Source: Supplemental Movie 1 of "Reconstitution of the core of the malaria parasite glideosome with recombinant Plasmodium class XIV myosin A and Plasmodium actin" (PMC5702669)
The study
The authors make the malaria parasite (Plasmodium falciparum) class XIV myosin PfMyoA and the parasite actin PfAct1 in Sf9 insect cells, purify them, and test how the motor and actin work together outside the cell.

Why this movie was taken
It is one of a pair of in vitro motility assays, one with Plasmodium actin and one with skeletal muscle actin, under the same conditions. File order suggests this is the Plasmodium actin one, but this is not certain. There are no cells. PfMyoA with its light chains is fixed to the coverslip, and actin filaments stabilized with jasplakinolide are added with 2 mM MgATP at 30°C. White is actin-chromobody Emerald, a fluorescent protein that labels actin filaments; the myosin is not labelled. Single panel, TIRF microscopy, 5 frames per second for 24 s (121 frames), 0.1066 µm per pixel. The file plays at 4x real time. Scale bar 3 µm.

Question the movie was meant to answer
What do the actin filaments do on a surface coated with PfMyoA in the presence of ATP?

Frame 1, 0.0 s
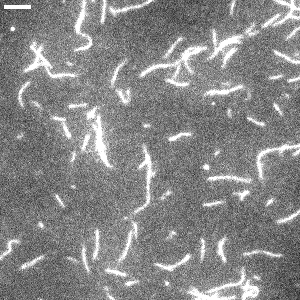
PfMyoA is the short-tailed class XIV myosin that, in the living parasite, is anchored beneath the plasma membrane in the glideosome. There it pulls on short, unstable actin filaments coupled to surface adhesins, driving gliding and host-cell invasion. Here that geometry is reduced to two proteins: the motor and its light chains are fixed to glass, and the filaments are free to be carried. Each head should bind actin, swing its light-chain-stiffened lever as it releases phosphate and ADP, then detach on binding new ATP. In solution, ADP leaves actin-bound PfMyoA at about 330 per second, which implies that a head holds actin for only about 3 ms before it can let go [PMC6650474]; many heads must therefore share a filament to move it steadily. Jasplakinolide is needed because PfAct1, if this is the Plasmodium actin movie, otherwise tends to form only short, unstable filaments [PMC3188518].

At the start, the chromobody marks many separate filaments, the isolated ones mostly about 1–4 µm long with a median near 2 µm, lying in the thin TIRF layer and so held at or very near the motor surface. They point in all directions, as expected if filaments land at random on unaligned motors. Some are sharply bent, and others overlap or are bundled into brighter, thicker strands. One frame cannot separate active gliding from passive binding; displacement along each filament's own axis would reveal motor-driven transport.

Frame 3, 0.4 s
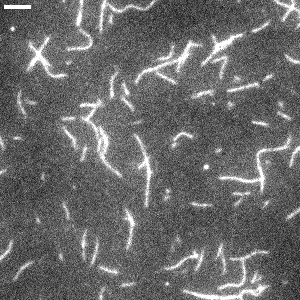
PfMyoA is actively transporting these filaments: most have slid along their own axes by roughly 0.8–1.4 µm in 0.4 s, or about 2–3.5 µm/s, while a few lag. Neighbours travel in opposite directions and several bright spots stay fixed, so neither flow nor stage drift explains the motion. Myosin steps along actin in one direction only, so the way a filament lies on the glass probably sets which way it goes.

The long hooked filament shows this best. Its tip advances and its rear follows round a bend that stays almost in place, so heads all along its length are probably pulling each segment through the path taken by the front.

What looked like one filament resolves into two that slid apart in opposite directions; their combined length exceeds the original, which argues against breakage. The thick central strand also splays, so at least some of the "bundles" noted earlier were transient overlaps rather than stable cross-linked actin.

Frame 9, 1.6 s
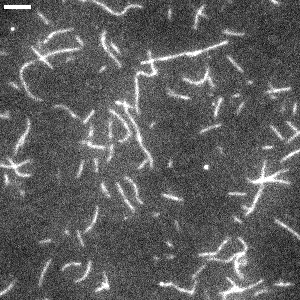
PfMyoA keeps the filaments gliding without pause, so the fast start was sustained transport. In the upper centre, the sharply bent filament's leading tip advances about 3.5 µm in 1.2 s, near 3 µm/s; the long central filament's rear retreats about 4.5 µm, slightly faster. Continuous travel suggests enough heads share each filament that another holds and pulls as one lets go.

That tip moves toward the centre while the corner behind it stays put, and the wavy filament at the upper edge draws its tail along waves that barely shift. Heads along the length probably confine the trailing actin to the path its tip laid down, whereas the free tip can bend before the next head catches it, which would explain the new sweeping arc at the left.

Filaments cross without stopping, further evidence against cross-linking. A short filament beside the right-hand cluster barely moves while its neighbours glide, so ATP is not limiting; inactive heads or nonspecific sticking probably hold it.

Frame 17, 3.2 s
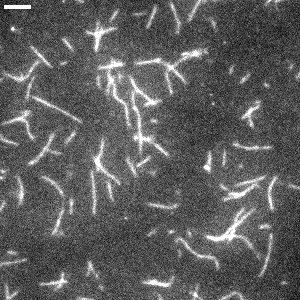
PfMyoA continues to move most filaments at about 3 µm/s, with no sign of ATP running down. The large arc at the left slides out along its curve and becomes a nearly straight filament, its front advancing about 5 µm in 1.6 s. The central filament's sharp corner also vanishes once its tail has been drawn through. The bends therefore seem to be held by motors along the path rather than fixed in the actin; with fewer attachments behind it, the passing tail can relax.

As the arc unrolls, a shorter filament slides past its front in the opposite direction without stopping either, so each probably has its own set of heads.

At the upper left, a straight filament about 3 µm long stays put throughout, while the filament crossing it is carried over it and away. Motors immediately around it must be working, so local inactive heads or sticking probably pin it; its crossing partner's escape again argues against cross-linking.

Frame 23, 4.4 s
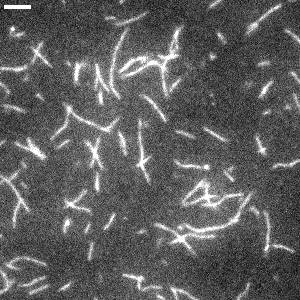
PfMyoA still drives gliding at about 3 µm/s, and the thick strand at the lower right comes apart into separately moving filaments. One slides left, its tail retreating at nearly 4 µm/s. The remaining arc lengthens at both ends to nearly 10 µm. Growth is unlikely in these preformed, jasplakinolide-stabilized filaments; the arc is probably two overlapping filaments carried apart along one path, another transient overlap.

The filament that straightened from the left-hand arc becomes wavy, its rear advancing at about 3 µm/s but its front at only about 2.5 µm/s. This supports motor-imposed bending: rear heads keep pushing while front heads meet resistance or pull off-axis, so a filament that was straight moments before buckles. The sharp corner that seems to form at its front is a second, short filament: it approaches on its own line from the group below and is gliding over the long filament's tip at about 4 µm/s.

A filament about 1.4 µm long near the fixed bright spot creeps about 1.8 µm in 1.2 s, while a slightly longer neighbour passes the spot at about 3 µm/s. Fewer working heads or local drag probably slow the first, so short length alone may not explain it. The upper-left filament remains pinned.

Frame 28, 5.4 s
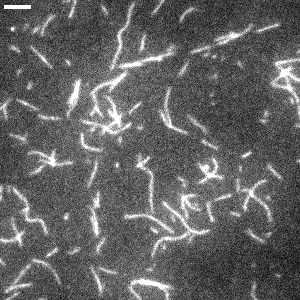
PfMyoA keeps gliding going at full speed, but the pull is not even along a filament. On the long central filament, the tail advances about 4 µm in 1 s and the tip only about 3.5 µm. As the tip slows, the segment between them bows sideways into a corner. Rear heads are probably pushing against a front held back by slow or strongly bound heads, so the loosely held middle buckles. This qualifies my earlier picture of actin confined to its tip's path: a stretch with few attachments can leave it.

The short filament it crosses stays pinned. At the fixed bright spot, another filament's rear barely moves for about 0.4 s, then follows through at roughly 4 µm/s, as if a temporary hold had given way.

The 10 µm arc separates into two filaments, supporting overlap rather than growth. A new tangle forms at the right edge; whether it disperses will help distinguish chance crossing from sticking.

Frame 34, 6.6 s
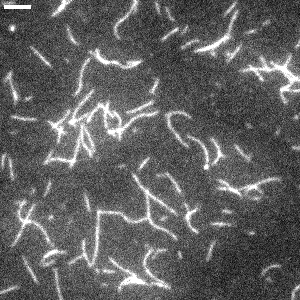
PfMyoA keeps transport at about 3 µm/s, and the thick strands now show two different kinds of contact. The strand left of centre opens into filaments that slide apart in opposite directions, as expected for an overlap of opposite polarity. The upper-central strand instead travels about 3.6 µm while staying bright and thick, bending as a unit and fraying at its ends. Probably its filaments share a polarity, so the motors carry them together; weak lateral attraction could also hold them. Brightness alone therefore does not mean a brief crossing.

In the lower centre, one filament's tip slows to about 1 µm/s for 0.4 s while the straight segment behind it turns wavy, then speeds up again. This supports buckling against a temporarily held front. It then meets a vertical filament, so the long right-angled shape is two filaments.

The right-edge tangle has not dispersed: its arms extend at gliding speed but stay joined, so sticking remains possible. The upper-left filament is still pinned.

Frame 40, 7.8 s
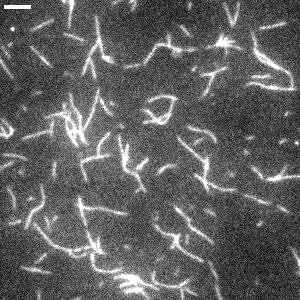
PfMyoA keeps its partners gliding at about 3 µm/s, and this interval resolves the right-edge tangle. Its filaments draw apart into a smaller group with a long, sharply bent path, so the tangle was largely a chance crossing rather than lasting adhesion. The upper-central strand also splays into diverging filaments, so its shared transport was temporary, which weakens the case for lateral attraction there. The bright cluster near the bottom frays but persists, so stronger association is still possible there.

Near the centre, a filament descending from the crowded group meets one travelling up toward it. They briefly look like a single arc almost 10 µm long, which then brightens in the middle and shortens as they overlap. This is the reverse of the earlier separations, and neither filament is visibly halted by the other.

The short central filament beside this encounter stays put while both move past, as it did when the long central filament slid over it earlier, and the upper-left one is also still pinned. Both are probably anchored locally. Right of centre, bent filaments cross into a closed loop, probably two or more rather than one ring.

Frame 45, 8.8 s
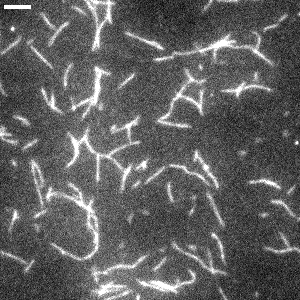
PfMyoA now takes apart most of the large shapes, showing that they were temporary arrangements of independently driven filaments. The closed loop opens as its upper filament slides out past the corner and another leaves leftward, confirming it was not a ring. The sharply bent path at the upper right also separates, so part of its corner was a junction between filaments.

The stepped chain above the loop releases two filaments under about 2 µm long, which keep gliding; one covers roughly 3.6 µm/s. Even this little actin probably spans enough working heads for continuous transport, so the earlier creeping filament was more likely held by local drag or inactive heads.

The bottom cluster divides into two bright bundles that move apart, weakening the case for one stable aggregate, though each half may still be associated. The bright upper-right node stays in place while its arms change, so a local sticking point is possible. The pinned filaments at upper left and near the centre remain held.

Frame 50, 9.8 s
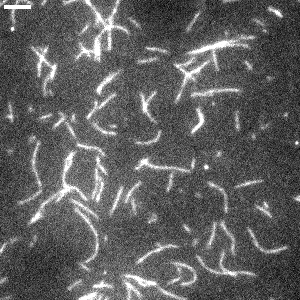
PfMyoA keeps gliding at about 3 µm/s, and motors now pull apart the thick strand left of centre. Its upper part leaves at almost 4 µm/s while still thick; the lower part crosses over and separates. Several filaments probably travel together for a time because they share polarity, without being permanently linked.

The upper-right node behaves differently. It remains in place, but its right arm is drawn in and straightens, leaving a smooth bundle about 7–8 µm long. Local sticking or lateral association therefore remains possible there. In contrast, the bottom bundle splays into diverging filaments, further weakening the stable-aggregate idea.

On the large lower-left curve, the tail advances nearly 4 µm while the bend stays almost in place, again fitting motors that hold actin along its path.

A filament crosses the pinned one at upper left, which still does not move. Right of centre, another filament slides clear of the fixed bright spot. The spot has been there since the start and filaments pass it without shortening, so it is probably a stuck particle or small actin aggregate rather than part of any of them.

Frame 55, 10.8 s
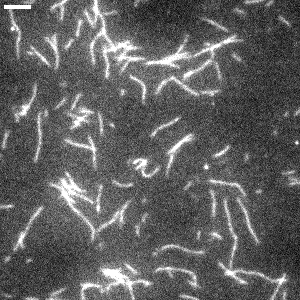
PfMyoA now gives the clearest example yet of motors pushing actin against a blocked front, and the block lies at the short central filament that has been pinned throughout. A filament about 6 µm long slides leftward onto it and its front stalls there. Its rear still advances about 3.6 µm in 1 s, the middle bows into a U, and the filament piles up as a tight curl over the pinned one. Whatever holds the short filament, such as inactive heads or local sticking, may also have caught this front, or the pinned filament itself may be the obstacle. It is not an absolute barrier, because other filaments crossed it earlier. Another short filament in the knot may contribute.

Unobstructed filaments are unaffected: at the lower right, a curved filament's tip and tail both advance about 3.5 µm, its bend straightening as it goes.

The smooth upper-right bundle divides as one strand leaves leftward, weakening the case for lasting association there. Two filaments forming a lower-left arch slide apart in opposite directions, while new clusters gather at the left and bottom. Traffic thus keeps making and breaking contacts, without yet showing net aggregation.

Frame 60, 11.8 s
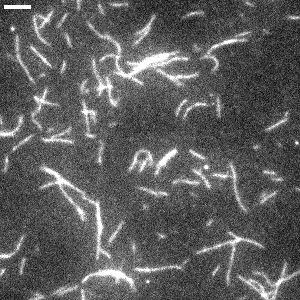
PfMyoA now clears the central blockage, so the hold on that filament's front was temporary and the actin was not permanently trapped. The tight curl rounds into a loop and then opens into an arch around the short pinned filament, which shows again between its limbs and has not moved. The arch's left end has begun to draw out, so it is probably the original front, pulled on by heads once the obstruction released. A second hook forms and partly opens beside the upper-right node, again suggesting brief resistance to the front while the rear is still pushed.

Unobstructed filaments keep their pace: one right of centre draws its tail forward almost 4 µm in 1 s as its front curves.

Associations are mixed. The left cluster spreads into branching paths, whereas the upper-central filaments gather into a broader, brighter bundle. The bottom cluster becomes a smooth arch, suggesting that motors can align crowded filaments along a common path. Lateral attraction remains possible in both places. The upper-left filament is still pinned.

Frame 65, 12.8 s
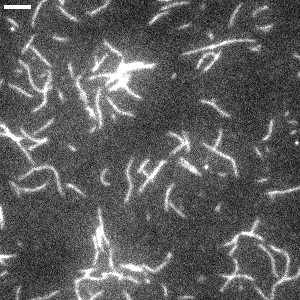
PfMyoA both clears and creates congestion here. Near the centre, the left end of the arch leads: it advances at about 3.3 µm/s while the rear comes round the bend, leaving a nearly straight filament gliding away and the short pinned filament alone in its old place. The blocked filament therefore recovered full speed without carrying its obstacle along. Beside it, a thick bar slides apart lengthwise into two filaments moving in opposite directions, indicating an overlap of opposite polarity.

The upper-central bundle does the reverse. Its right end draws leftward at about 3.6 µm/s while actin gathers into a bright knot with radiating arms. Motors are probably delivering filaments faster than they leave, though lateral attraction could help hold them; whether it disperses will be informative.

The bottom arch breaks into branching paths, so that alignment was temporary. Toward the upper right, a filament from the central group reaches the node, making one apparently long strand. The upper-left filament remains pinned.

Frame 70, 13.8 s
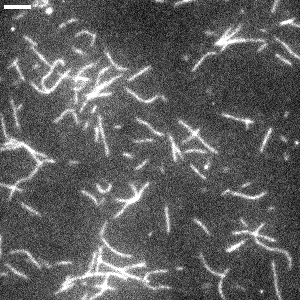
PfMyoA disperses the upper-central knot within 1 s, weakening the case that lateral attraction was holding it together. Filaments leave in opposing directions: one slides out toward the upper right at almost 4 µm/s, while a smaller, still bright group moves toward the lower left. The motors had probably gathered filaments of mixed polarity, and only those pointing the same way stay together for a time. Another escapes to the right, then becomes wavy as its tip slows, again suggesting a briefly resisted front.

On the lower-left arch, motors draw the tail roughly 4 µm round a bend that barely shifts. Below centre, a filament only about 2 µm long turns from a C into a U without gliding away. One end stays within about 0.3 µm of the same place for the whole second while the other swings round by almost 2 µm. That end is probably a stalled front against which the remaining heads keep pushing, so even very short actin can buckle when its tip is held.

Crowding now builds elsewhere: the upper-right strand gathers into a bright fan as new filaments arrive, and the bottom cluster thickens again. The upper-left and short central filaments remain pinned.

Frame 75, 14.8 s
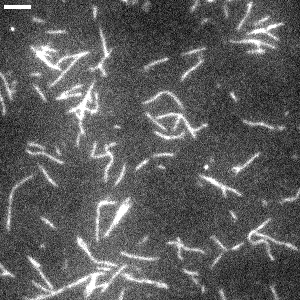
PfMyoA keeps traffic moving at full speed, and the crowd at the upper right shifts rather than clears. The crowded base of the earlier fan empties within 1 s, leaving no bright residue, which weakens my earlier suggestion of a lasting sticking point there. Some of its filaments leave leftward, but others slide right and meet filaments arriving from the right edge, so a new, denser fan has formed about 3 µm farther along. It looks like traffic meeting head-on rather than fixed actin. The left network opens. Its long filament sends its tip down by about 3.4 µm while the bend stays in place, again fitting motors that hold actin along its path.

The upper-central group gathers into a knot, lines up briefly as nearly parallel strands, then splays, with two strands leaving side by side. Shared polarity could explain such short-lived company. In the lower centre, by contrast, the crossed filaments close into one thick, wedge-shaped bundle. Alignment by the motors is probable, but lateral attraction remains possible.

Near the centre, several filaments cross into a closed outline rather than forming a single ring. The short central filament stays pinned as a neighbour passes; crowding now hides the upper-left one.

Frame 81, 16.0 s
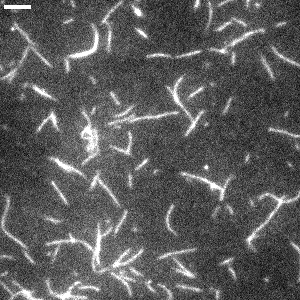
PfMyoA builds a new tangle left of centre by continuing to push filaments whose fronts have stalled. A long filament in the upper-central group slides downward until its lower end nearly stops. Its upper end keeps advancing by roughly 2 µm, so the middle develops tightening waves and then folds into a bright, curled knot. A second filament turns down beside it and buckles too. Crowding with the filaments below, or heads that release slowly, probably blocks both fronts; the earlier curl that cleared suggests that this need not be permanent.

Elsewhere, traffic stays fast. The thick wedge in the lower centre thins into separate filaments within about 0.6 s, weakening the case for lateral attraction there. The central closed outline opens, and one of its filaments glides left past another, briefly making an apparently much longer strand. The upper-left network clears into a smooth, thick J-shaped bundle as a thin filament leaves its upper end. Shared polarity could align that bundle, but its lasting cohesion is untested.

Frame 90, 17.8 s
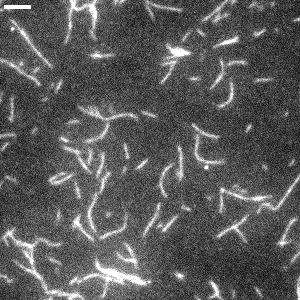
PfMyoA clears the knot left of centre: it opens into a branching star, then by about 1.2 s a ladder of crossings, and finally separate gliding filaments. The stalled fronts were therefore held only temporarily, as the earlier central curl suggested, and continued pulling by many heads probably unravels the folds.

The motors also carry a compact, bright group near the top about 6 µm at roughly 3.6 µm/s. It stays together until it meets crossing filaments, slows and gains arms as a new knot. Shared polarity or lateral attraction could explain its cohesion. The J-shaped bundle straightens as it glides upward, then joins a forked group at the top edge.

Right of centre, a descending filament's tip turns sharply beside the fixed bright spot and keeps going near 3 µm/s, so that obstacle may deflect actin without stopping it.

The short central filament remains pinned. The pinned upper-left filament now forms the lower part of a straight, stationary strand about 6.5 µm long. Its lower end has not shifted, and the added length slid out from its upper end at gliding speed before stopping. A second filament has therefore probably come to rest overlapping or end to end with it; growth at that speed is very unlikely.

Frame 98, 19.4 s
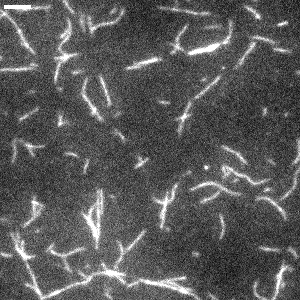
PfMyoA now pulls the knot near the top into alignment and then apart, much as motors would sort filaments by polarity. Its tangled arms line up into one long strand within about 0.8 s, and the strand then divides lengthwise into two thick bundles that separate. The brighter one shifts only about 3 µm in 1.6 s, slower than free filaments, perhaps because opposed filaments dragged on each other first. Each bundle stays thick, so shared polarity or lateral attraction remains possible.

Lower left, the motors do the reverse: short filaments converge into parallel strands, slide down onto another bundle whose upper end hardly advances, and form a dense wedge.

The long upper-left strand finally breaks free. From about 18.6 s its lower end, in the same place since the movie began, moves roughly 2.4 µm toward the corner and vacates the pinned filament's place. The pinned actin was therefore held for many seconds but not permanently. Pull from the filament that joined it, or a chance release of the hold, could explain the escape. The filament deflected at the fixed bright spot passes clear of it, confirming that the obstacle did not trap it. The short central filament remains pinned.

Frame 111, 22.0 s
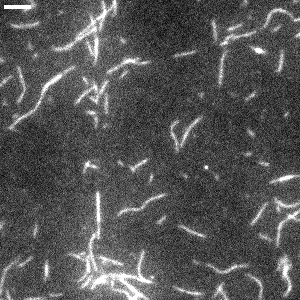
PfMyoA now repeats the same cycle in several places: it gathers filaments, aligns them and pulls them apart, with no sign of slowing. Right of centre, crossing filaments line up by about 20.2 s, crowd into a bright star, then separate within roughly 1 s into independently moving strands. The dense lower-left wedge also empties. Much of its actin slides down into the bottom cluster, leaving a thin, straight strand, so that jam was traffic rather than stable aggregation.

Near the top, the brighter bundle sheds a filament leftward while a compact group about 1.8 µm long moves right at perhaps 2 µm/s. That fits motors sorting opposed polarities, although the compact group's cohesion could still reflect lateral attraction.

The released upper-left strand slides off toward the corner at about 3.4 µm/s, leaving no actin where the pinned filament had been. At the left, a filament emerging from the upper tangle advances its tip at about 4 µm/s. The strand behind it, about 10 µm long and thicker in part, probably contains overlapping filaments rather than newly grown actin. The short central filament keeps one end fixed while its other end swings to a shallower angle, so it is probably held near that end only, and the hold is unusually persistent.

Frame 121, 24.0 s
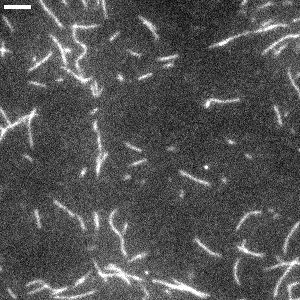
PfMyoA is still gliding actin at about 3 µm/s at 24 s, so ATP and working heads last through the recording. The 10 µm left-hand strand forks as one filament continues toward the edge and another turns downward, confirming overlap rather than growth. The thin strand left by the lower-left wedge was also composite: within 0.6 s it separates into a thick upper piece and another below. The upper piece then meets a filament descending the same line, so opposite polarities share that track.

Motors still buckle actin. Near the top, a descending filament's tip stalls after about 23.4 s and the straight length behind it folds into waves, probably because rear heads keep pushing. At the upper right, crossing filaments align into a smooth strand about 10 µm long; lateral attraction cannot be excluded there.

The short central filament never escapes: one end has stayed in place for all 24 s while the rest pivots about it, as expected of actin held near a single point. Overall, motors repeatedly gather, bend and separate the actin, without clear lasting aggregation or progressive shortening.

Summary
PfMyoA heads fixed to glass hydrolyse ATP and swing their light-chain-stiffened levers, carrying actin filaments along their own axes. Each head probably holds actin briefly, so many must share a filament. At 0.0 s the filaments lie in random directions, and by 0.4 s most are sliding. Tracked moving filaments have a median speed near 2.8 µm/s, mostly 2–3.5, and the fastest reach about 4. This stays the same through 24.0 s, so neither ATP nor working heads run out.

Tails follow round bends that barely shift, suggesting that heads along the length hold actin on the path of its tip. When a front stalls, rear heads keep pushing and the filament buckles: a curl at 10.8 s, formed where a filament ran onto a short pinned one, clears by 12.8 s, and a knot at 16.0 s clears by 17.8 s. Crossing filaments repeatedly gather, align and separate, as with the upper-central knot at 12.8–13.8 s. A few filaments stay held. The upper-left one keeps its place until about 18.6 s, then slides away; the short central one keeps one end fixed for all 24 s while the rest pivots.

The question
On PfMyoA with ATP, most filaments glide fast, continuously and lengthwise at roughly 3 µm/s, in all directions, while a minority pause or stay held. The movie answers this clearly. Displacement from 0.0 to 0.4 s shows transport; opposite directions and fixed spots rule out drift; 5.4–9.8 s show it sustained; and 22.0–24.0 s show it persisting. Buckling at 10.8 s supports motors pushing from behind.

The movie cannot show that motion needs ATP, because there is no ATP-free control. Nor does it identify the actin. In the companion movie, filaments measured the same way glide at about 3.8 µm/s, close to the 3.9 µm/s published for PfMyoA on skeletal actin at 30°C [PMC6650474]. The slower gliding here therefore fits the Plasmodium actin movie, but with one field of each it proves neither the identity nor a true difference in speed.

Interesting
1. Stalled fronts with buckling rears (10.8, 13.8, 16.0, 24.0 s) suggest uneven grip along a filament, from inactive heads, slow release, stuck actin or crowding. At 10.8 s the block coincides with a pinned filament. I am confident of the buckling, less so of its cause elsewhere. Varying motor density, removing inactive heads and labelling myosin would test this; buckle wavelength could report head spacing and filament stiffness.

2. Bundles form and come apart (12.8–13.8, 19.4, 22.0 s), suggesting that motors sort filaments by polarity. I am moderately sure, because polarity is unmarked and some groups stay together, so lateral attraction remains possible. End-labelled filaments would show polarity; changing salt, any crowding agent, filament density or chromobody level would test attraction.

3. Filaments of about 1.2–2.1 µm that are moving glide almost as fast as longer ones (median 2.7 against 2.9 µm/s), as at 8.8 s, whereas a few creep or stay held. Few heads may suffice, relevant to the parasite's much shorter filaments, with local sticking explaining the rest. Measuring speed and run length against filament length and motor density would test it.

